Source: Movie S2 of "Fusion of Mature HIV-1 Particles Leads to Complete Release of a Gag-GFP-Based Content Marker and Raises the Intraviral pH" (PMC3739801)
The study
The authors test whether a fluorescent protein packed inside HIV-1-based particles is a valid marker for virus-cell fusion. They track single particles that also carry a second, pH-sensitive label.

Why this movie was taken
It examines a virus that, unlike HIV-1, needs low pH to fuse. HIV-1-core particles carrying the ASLV-A envelope protein were bound in the cold to CV-1 cells (African green monkey kidney) expressing the receptor TVA950, then warmed to 37°C. Red is Gag-iCherry, the viral content marker, whose fluorescence depends little on pH. Green is YFP-Vpr, a viral core marker that is dimmer in acid and brighter towards neutral or alkaline pH; overlap looks yellow or orange. The cells are not labelled. Single panel, strongly magnified, so pixels are visible; a white circle marks one particle in the opening frame. The methods give one image every 2.2 s; frames in the file may be repeated. No clock or scale bar is visible in the frames checked.

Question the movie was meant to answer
How do the red and green signals of a single particle behave over time after warming?

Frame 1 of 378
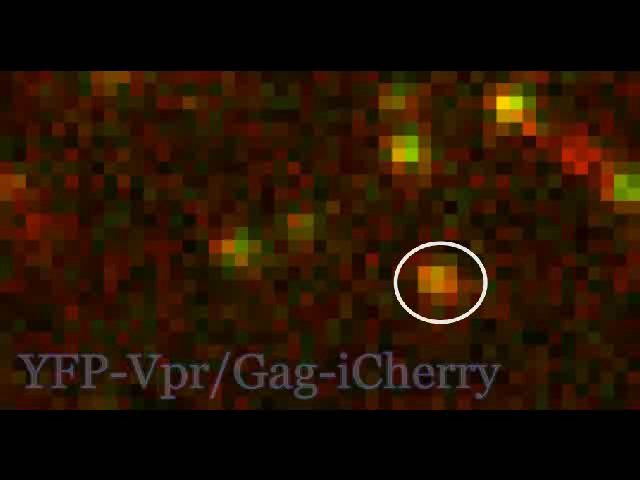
Single HIV-1-core particles wearing the ASLV-A envelope protein sit among unlabelled CV-1 cells, whose TVA950 receptor captured them in the cold. In other work, TVA binding primes this envelope but fusion needs acid (PMC1764858), so the cell must first internalise the virus and acidify the endosome around it. Gag-iCherry is cut by the viral protease during maturation, freeing iCherry that can escape once a fusion pore opens (PMC4749635). YFP-Vpr stays with the core at first and dims when the virus interior acidifies. It can brighten at fusion for two reasons: recovery from endosomal acid, or simply because the cytosol is slightly less acidic than the inside of a virion (PMC4625717). The experiment asks whether iCherry loss coincides with YFP brightening, which would separate fusion from bleaching or loss of focus.

At this opening moment the circled particle still holds both markers: iCherry and YFP overlap in one compact spot, so its content has not been lost. Its iCherry outweighs its YFP, while several neighbours are YFP-rich and one nearby spot shows almost only iCherry. Unequal Vpr packaging could explain this spread, as could acid already quenching YFP in some particles; one frame cannot tell which, nor whether the circled virus is still at the surface.

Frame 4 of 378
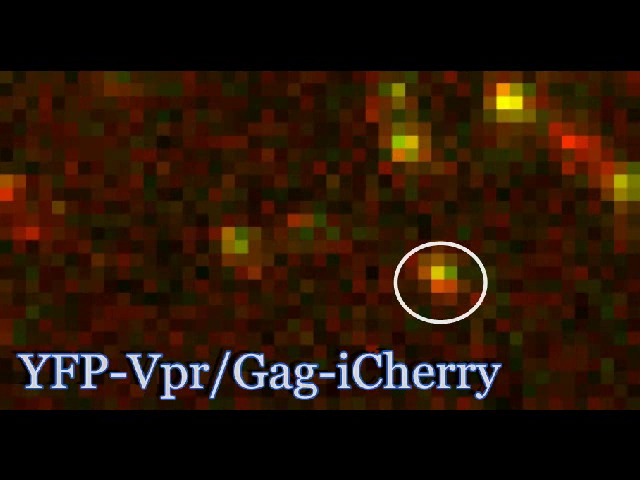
The circled virus has not fused: it keeps both its iCherry content and its YFP-Vpr and stays within about a pixel of where it was. Only one new image appears here, the earlier frames being repeats, so about 2 s of biology has passed. Its neighbours also stay nearly in place, as expected for particles held by TVA or sitting in slow-moving endosomes, though position alone cannot separate the two.

YFP looks stronger at the circled particle's centre, but similar pixel-scale shifts occur in neighbouring viruses, so photon noise or slight jitter explains this better than a pH change. The iCherry excess I noted earlier is therefore not a reliable sign of this particle's composition or acidity. The iCherry-dominated spot between two YFP-bearing particles persists and is elongated, so it is a real object, probably Vpr-poor particles or cellular autofluorescence, though acid-quenched YFP remains possible.

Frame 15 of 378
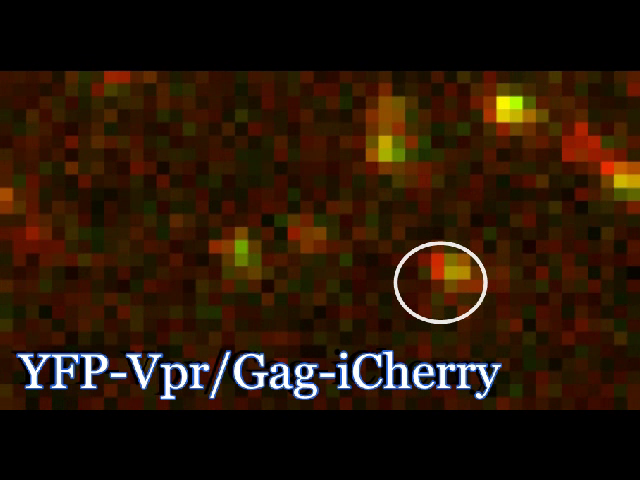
The circled virus is still intact and unfused: over roughly 9 s (only about four new images, as some are repeats) it keeps its iCherry and its YFP-Vpr and moves about a pixel at most. Its YFP share dips, then returns within one or two images, and neighbours flicker similarly, so I read this as photon noise rather than acidification and recovery. The slight offset between its two markers comes and goes too, and could reflect jitter between exposures, so it does not show content separating from core.

One YFP-bearing neighbour shifts about two pixels while the bright particle beside it barely moves, so this is that virus's own motion rather than stage drift. It could be diffusing with TVA in the membrane or riding in an endosome; a step this short cannot tell. The elongated iCherry-dominated object still lacks clear YFP, which makes noise an unlikely reason, but leaves Vpr-poor particles, autofluorescence and acid quenching open.

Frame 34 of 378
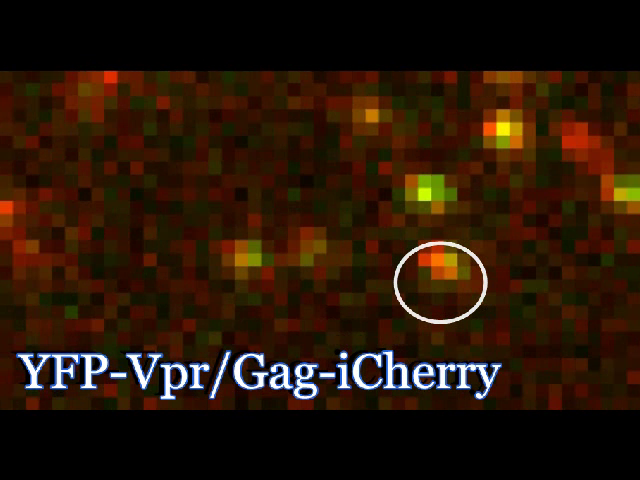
The circled virus still holds its iCherry, so its content has not escaped over this interval of about 15 s (seven new images). Its iCherry slightly outweighs its YFP-Vpr, but this balance goes up and down between images, so I would not call it quenching.

The clearest activity is transport. A YFP-rich virus leaves a dimmer particle it overlapped at the start and advances steadily toward the circled one, covering nearly two particle widths without reversing. The dimmer particle and the circled virus do not share this path, so it is not stage drift. Such persistence favours directed movement over free diffusion, probably an endosome pulled by a motor or a surface virus carried by actin flow. Its strong YFP gives no sign of acid quenching, so it could be in either place.

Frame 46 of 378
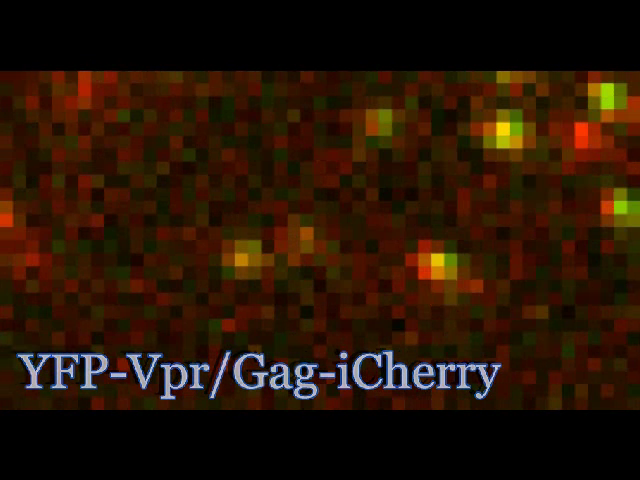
A YFP-rich virus breaks into fast transport, probably in an endosome hauled by a microtubule motor. It had been creeping toward the circled virus. Now it turns away, reaches the bright neighbour, overlaps it in one image, and a particle with matching strong YFP then appears beyond, near the field edge. This covers about five particle widths in roughly 9 s (four new images), with the largest steps mid-run and a shorter last one. The neighbour brightens in both markers during the overlap and then returns to its earlier level, so this was two particles crossing, not YFP dequenching or lasting merger. Identity through the overlap is inferred. The sharp turn and speed make actin flow at the surface less likely. The persistent strong YFP gives no sign of acidification.

The circled virus stays nearly in place and keeps both markers. Its YFP stays within its image-to-image scatter, so nothing indicates quenching or fusion.

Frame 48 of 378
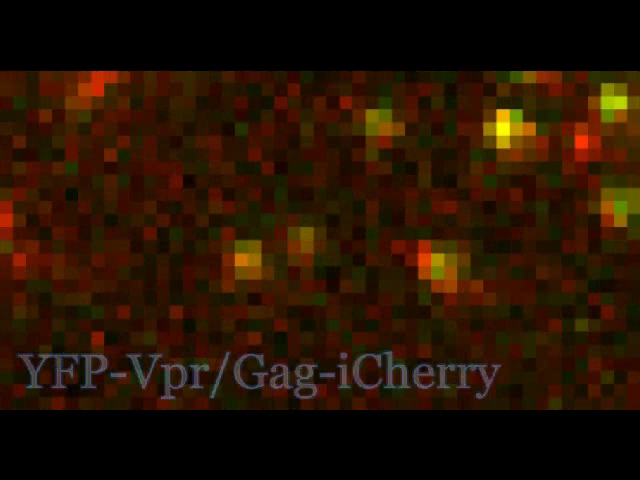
The fast-moving virus has stalled. Only one new image, about 2 s of biology, separates these views, and the particle near the field edge advances by less than a pixel, after steps of several pixels during its run. Together with the shorter last step I noted earlier, this fits a motor-driven endosome that has paused or detached from its track, since such carriers typically move in runs and pauses. One small step cannot show how long the stop will last, though.

Its YFP-Vpr looks slightly weaker relative to iCherry, but the viruses do not change together: the bright one it passed gains signal, while a dim central particle shifts toward YFP. Such mixed, single-image changes fit photon noise better than endosomal acidification.

The circled virus keeps both iCherry and YFP-Vpr and stays within about a pixel. Its content is retained, with no sign of a fusion pore.

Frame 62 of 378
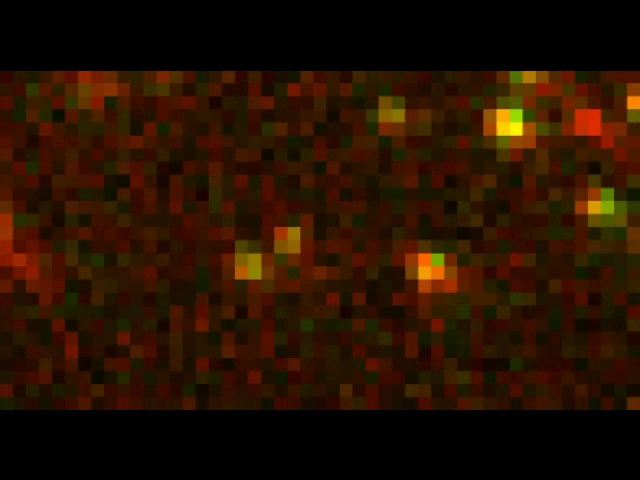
The circled virus still holds its iCherry, so its content has not been released, and it is not detectably acidifying. Over about 11 s (five new images) iCherry outweighs its YFP-Vpr in most views, but its YFP brightness stays level; the balance shifts mainly because iCherry flickers upward. Endosomal protons entering the particle would instead pull YFP down and hold it there. It drifts by less than half its width, away from the direction the bright neighbour shifts.

The fast virus did not fully stall: it creeps onward and now lies partly beyond the field edge, so its apparent colour change cannot be read as a pH signal. A YFP-bearing virus below it moves inward, the opposite direction, suggesting independent carriers or membrane diffusion rather than stage drift. A dim particle carrying both markers comes into view at the upper border beside the bright virus. The iCherry-dominated object wanders and changes outline without gaining clear YFP, probably a mobile vesicle or cluster, though its origin remains unresolved.

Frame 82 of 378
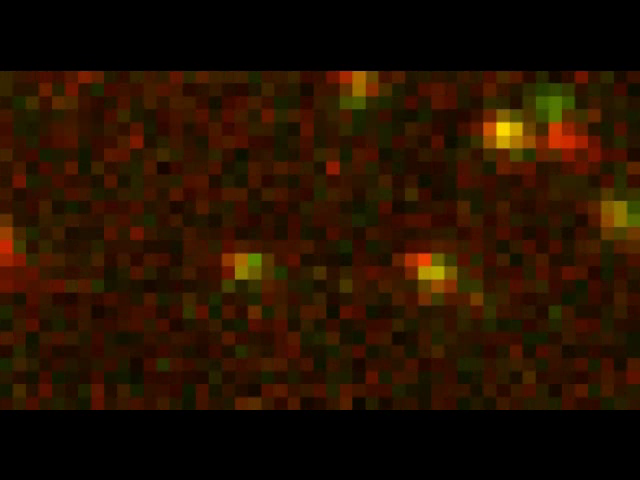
A dim virus at the upper border probably fuses during these 15 s (seven new images). It arrives beside the bright virus carrying both markers and shows iCherry with YFP in one image after another. Then, within a single 2.2 s interval, nearly all its iCherry goes while its YFP stays at least as strong, at almost the same place, and the iCherry is still missing in the images that follow. Bleaching would not act on one particle alone, and loss of focus would take YFP too, so release of free iCherry through a fusion pore fits best. The border clips it early on, so a YFP rise cannot be measured and exchange for another particle is not excluded.

The circled virus keeps its iCherry and a level YFP, so it has not fused. In the dim pair beside it, one virus approaches and touches its partner, then disappears from that spot. A faint YFP-bearing particle shows briefly about four particle widths away on the far side, then is lost. The partner does not brighten, so a fast run past it and out of focus is likelier than merger.

The fast virus has left the field. The iCherry-dominated object drifts in beside the YFP-only particle, but it was separate before the loss, so it is not the released content.

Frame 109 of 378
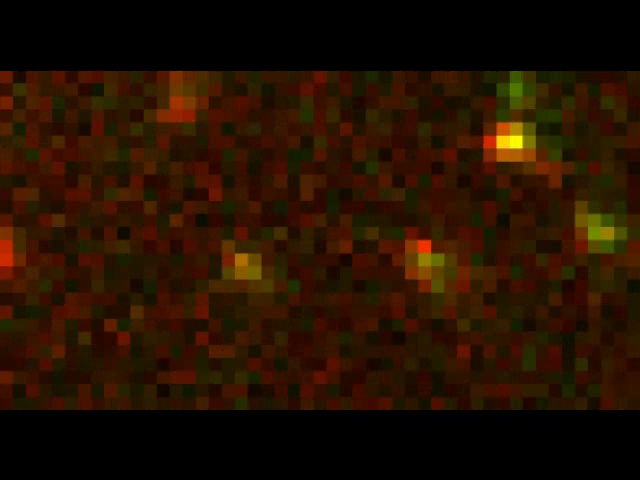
A virus at the upper border makes the clearest move, probably in a motor-driven endosome: after creeping it covers roughly four particle widths in about two imaging intervals (4-5 s), then pauses. Mid-run its YFP-Vpr and iCherry separate by about one particle width, then rejoin, as expected if the two signals are captured one after the other; this is not core separating from content. After the run its YFP is roughly half its earlier level while iCherry persists, so its interior may be acidifying, but the particle is dim and spread out, so this is only a possibility.

The particle beside the bright virus that had lost its iCherry keeps YFP without clear iCherry in all ten new images (about 22 s). It moves little, so capture delay does not explain this, and such persistence supports fusion rather than a flicker. The iCherry-dominated object spreads and vanishes, probably leaving focus or overlapping the bright virus.

The circled virus retains both markers; its YFP varies around a steady level, giving no sign of quenching or fusion.

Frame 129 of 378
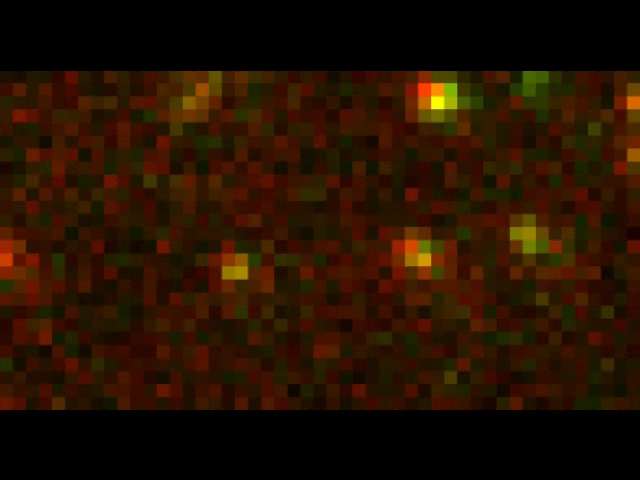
The bright virus starts a run, probably in an endosome picked up by a motor. For about 11 s it shifts by less than one particle width, ending slightly closer to the circled virus, then reverses, covering about one and then two particle widths in the last two intervals. The YFP-only particle stays behind, still without iCherry, so it is a separate particle rather than an extension of the bright one. Its lasting lack of iCherry still fits content release.

Another YFP-bearing virus, which also carries iCherry, approaches the circled one. It accelerates smoothly over several images, covers nearly two particle widths within this 15 s interval, then pauses. The two travellers move at different times and in different directions while others hold position, so they ride independent carriers rather than stage drift.

YFP returns in the dim virus at the upper border, so the acidification I suggested there was not sustained. The circled virus retains iCherry and YFP, with no sign of fusion.

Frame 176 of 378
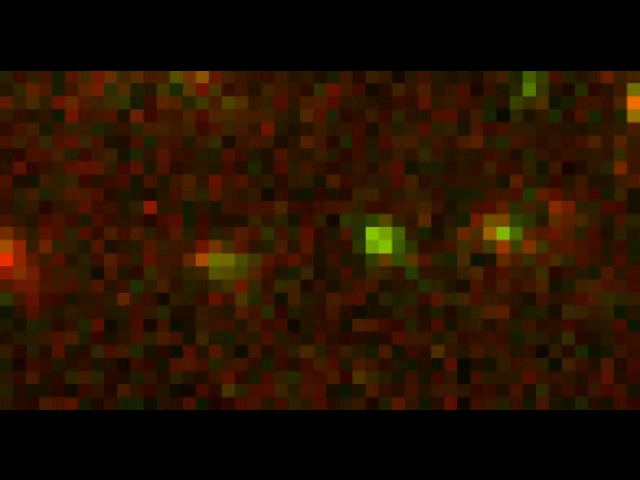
The circled virus has very probably fused, about 2 min into the movie. Its iCherry and YFP-Vpr hold steady until, within one 2.2 s imaging interval, it loses most of its iCherry while YFP brightens about 1.6-fold at the same place. A fusion pore explains both: free iCherry escapes into the cytosol, and near-neutral cytosol reaches the core. Bleaching of iCherry alone would not brighten YFP, and leakage inside an acidic endosome should not either. Rupture at the cell surface could mimic both changes, and spontaneous leakage of this kind is known for HIV-1 particles (PMC4749635); the movie cannot exclude it, but it does not depend on ASLV-A activation.

The YFP rise does not by itself show that the virus came from an acidic endosome. YFP does not fall beforehand, and pH-independent HIV-1 fusion also brightens YFP-Vpr, because the cytosol is slightly less acidic than a virion's interior (PMC4625717).

Unlike earlier flickers, both changes persist to the end of the interval. The core then shifts by about one particle width, but its double-labelled neighbour moves nearly as far the same way, so much of this is shared cell movement, not escape. That neighbour keeps its iCherry, so the loss is specific to one virus. The bright virus, also still double-labelled, runs out across the upper border.

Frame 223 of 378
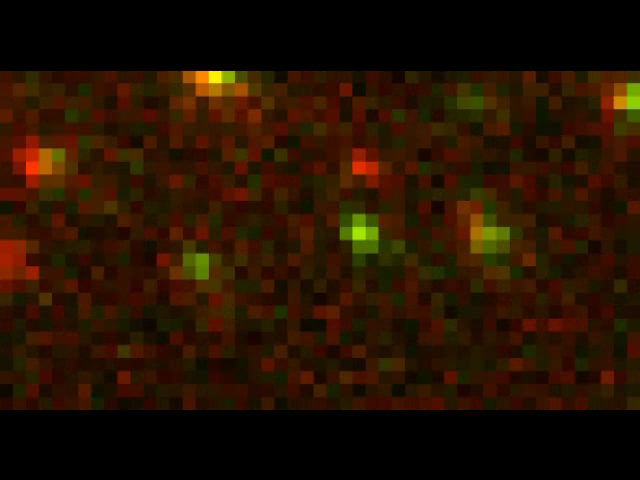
The fused virus stays in its post-fusion state. For about 37 s (seventeen new images) its core keeps strong YFP-Vpr without recovering iCherry and wanders by less than one particle width, much of it shared with its neighbours. This persistence strengthens the fusion reading: the core evidently remains at near-neutral pH, probably in cytosol close to where it fused, with no sign of re-acidification. In other work cores shed YFP-Vpr after fusion with a half-time of about 10 min in these cells (PMC4625717), so little loss is expected this soon.

An iCherry-rich object stretches out beside the double-labelled neighbour, then crosses the gap in a few images and stops about two particle widths from the core. It is probably a separate mobile vesicle or Vpr-poor particle, not the lost content, because it comes from the neighbour's side well after the loss, and free iCherry should dilute into the cytosol.

A bright double-labelled virus appears near the core and moves off to the upper border over about 7 s, probably in a motor-driven endosome. The YFP-only particle near the upper border also persists without iCherry. The virus on the core's other side ends with little iCherry; since its marker balance has fluctuated, this single view does not establish another fusion.

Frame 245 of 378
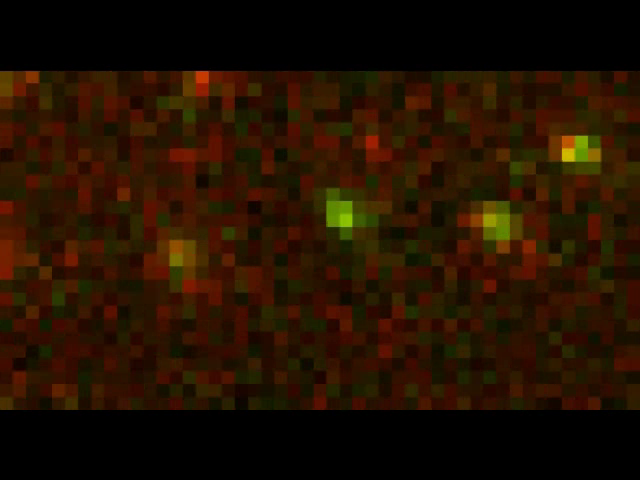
The fused virus stays in its post-fusion state for another 18 s or so (eight new images): its core keeps YFP-Vpr and never regains iCherry. It holds position, then shifts by most of a particle width in the last interval. Neighbours do not share that whole step, so the core itself probably moved, either with a nearby endosome or freely in cytosol. The iCherry-rich spot fades and does not follow, further evidence that it is a separate object.

The virus on the core's other side shows iCherry again alongside YFP, so its low iCherry earlier was a fluctuation, not another fusion.

A bright double-labelled virus enters from the field edge, covers more than one particle width in one interval, then slows and lingers, the run-and-pause pattern of a motor-driven endosome. Its marker balance swings both ways, but both remain, so it has not fused. Retained iCherry in these neighbours argues against general bleaching.

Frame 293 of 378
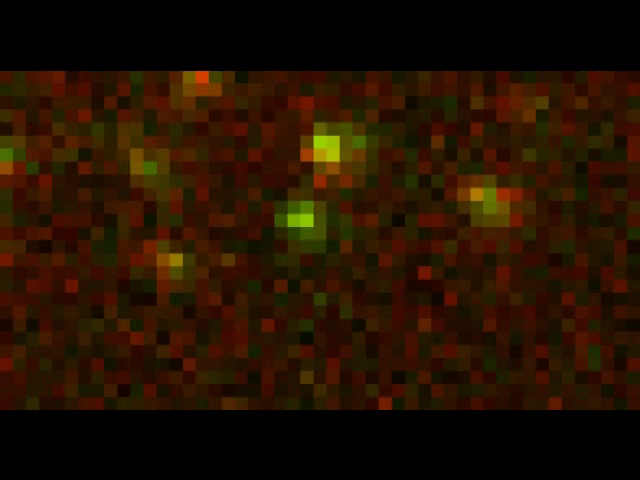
A double-labelled virus makes another fast run, probably in a motor-driven endosome. It lingers for about 30 s where it had stopped, then within one 2.2 s interval vanishes from that spot as a virus of similar brightness appears beside the fused core, roughly six particle widths away. Its path between is not seen, so identity is inferred; a different particle coming into focus is possible. The arrival carries iCherry as well as YFP-Vpr and sits about two particle widths from the core, so it has neither fused nor returned content to it.

The fused core still shows YFP-Vpr without clear iCherry throughout these 37 s (seventeen new images). It shifts by about one particle width in the first few images, away from its double-labelled neighbour, which does not follow, then largely holds its place, suggesting intermittent movement or tethering rather than steady diffusion. Its YFP dips and recovers, within earlier fluctuations, so there is no evidence of re-acidification.

The neighbour whose iCherry briefly weakens regains it, so that was no second fusion. The iCherry-rich spot wanders independently and fades, while another dim particle enters from the side opposite the neighbour.

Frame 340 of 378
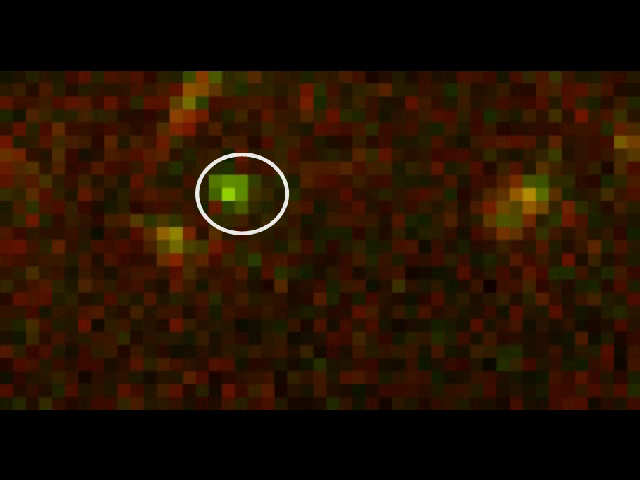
The released core has become more mobile, yet its marker state is unchanged: over about 37 s (seventeen new images) it keeps YFP-Vpr and never regains iCherry. It shifts one way, then moves more than one particle width in another direction over about 7 s in several unequal steps, then slows and creeps toward its double-labelled neighbour. The virus on its other side moves the opposite way during that burst, so this is not stage drift. In other work, cores released by ASLV-A fusion through TVA950 diffuse almost freely and faster than viruses still in endosomes (PMC3349758), which fits such motion; a core riding an endosome or caught intermittently by the cytoskeleton remains possible. The restored circle supports its identity. Its YFP weakens briefly and partly recovers, so there is no sustained re-acidification.

The bright double-labelled arrival stays one more image and is gone in the next without the core gaining iCherry, so it passed by, probably moving off or out of focus. The two flanking viruses retain iCherry alongside YFP, so the core's loss remains specific, as expected for fusion.

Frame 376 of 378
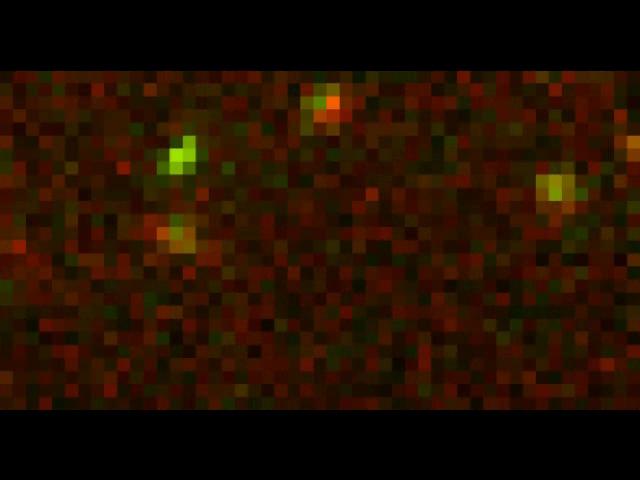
The released core stays mobile while its marker state holds: over the last 29 s or so (thirteen new images) it keeps strong YFP-Vpr and regains no clear iCherry, so it evidently stays at near-neutral pH. It first holds its place, then swings to one side, back the other way, and finally jumps nearly two particle widths in one interval, while drifting slowly along another axis. The nearest double-labelled virus barely moves, so this is not stage drift. Such reversals weaken the case for steady motor-driven transport; diffusion in cytosol, or riding an endosome that changes direction, fits better.

An iCherry-rich virus lingers nearby, then a similar one appears about four particle widths away in the last interval, probably after a fast endosomal run. It shows YFP as well as iCherry, as do the other neighbours, so neither fusion nor general bleaching is evident there. For the circled virus, abrupt iCherry loss with simultaneous YFP brightening, then lasting separation of the markers, is best explained by fusion. An acidic endosome is the likely site because this envelope needs acid, but nothing here reports the pH outside the particle.

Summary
ASLV-A-enveloped particles start bound to TVA950 on CV-1 cells. In other work, the receptor primes this envelope and endosomal acid triggers fusion (PMC1764858), so uptake must come first. The file holds 136 different images; at 2.2 s each it covers about five minutes (roughly 0.8 s per frame, because images are repeated). For the first two minutes the circled virus moves little and keeps both markers, with YFP-Vpr fluctuating around a steady level and no quenching step. ASLV-A is known to enter less mobile endosomes through TVA950 (PMC4065388), which would fit, though no endosome is labelled. Other viruses creep, run and pause independently, probably in motor-driven endosomes. One of them, at the upper border, abruptly loses its iCherry about a minute in and probably fuses first.

Between frames 151 and 154, about 120 s in, the circled virus loses most of its iCherry and its YFP brightens about 1.6-fold within one imaging interval. A fusion pore explains both: free iCherry escapes while near-neutral cytosol reaches the core. For the remaining three minutes the core keeps YFP without clear iCherry and becomes more mobile, while most neighbours retain both markers.

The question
For the circled virus, iCherry stays, then drops abruptly and does not return. YFP-Vpr is steady before the drop, jumps as iCherry disappears, and then persists, with at most a slight decline. Frames 1, 46 and 129 show both markers; 151 to 154 is the switch; 223 and 376 show the lasting YFP-rich state. The movie answers clearly, for one particle, that content loss and YFP brightening fall in the same 2.2 s interval, which supports iCherry loss as a fusion signal; it cannot order the two within that interval. It does not show acidification. YFP never falls before the jump, so the virus was either already in mild acid from the first frame or never measurably acidified. The companion HIV-1 Env movie, where fusion needs no acid, shows a similar YFP jump, attributed in other work to the cytosol being slightly less acidic than the virion interior (PMC4625717). In the companion ammonium chloride wash-out movie, by contrast, acid dims YFP to about a third before fusion restores it. Another companion movie shows YFP recovering while iCherry stays, so the two signals need not go together in every particle.

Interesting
First, the core travels further after fusion: about five particle widths net between frames 223 and 376, against less than one between 1 and 109. It does not break away at once; its first shift is largely shared with neighbours, and independent movement starts about a minute and a half later. I am fairly confident of the extra motion, less of its cause. Released ASLV-A cores in TVA950 cells diffuse almost freely in other work (PMC3349758), but this core may be riding an endosome. A label on the viral membrane would show when core and endosome part.

Second, fusion is asynchronous: two particles appear to fuse about a minute apart while others keep both markers throughout. Differences in uptake, endosomal acidity or envelope activation could explain this. I am confident that neighbours stay intact, not about the source. Labelled endosomes with calibrated pH, and timed addition of ammonium chloride, could separate these steps.

Third, the earlier border particle shows both markers in several images, then loses iCherry within one interval around frames 73 to 76 and stays YFP-only until at least frame 240, more than two minutes. This makes a Gag-iCherry-poor particle unlikely, but the field edge clips it and hides any YFP jump, so my confidence is moderate. A wider field, and the same recording with a fusion inhibitor or without acid, would test it and would also exclude spontaneous leakage at the cell surface.

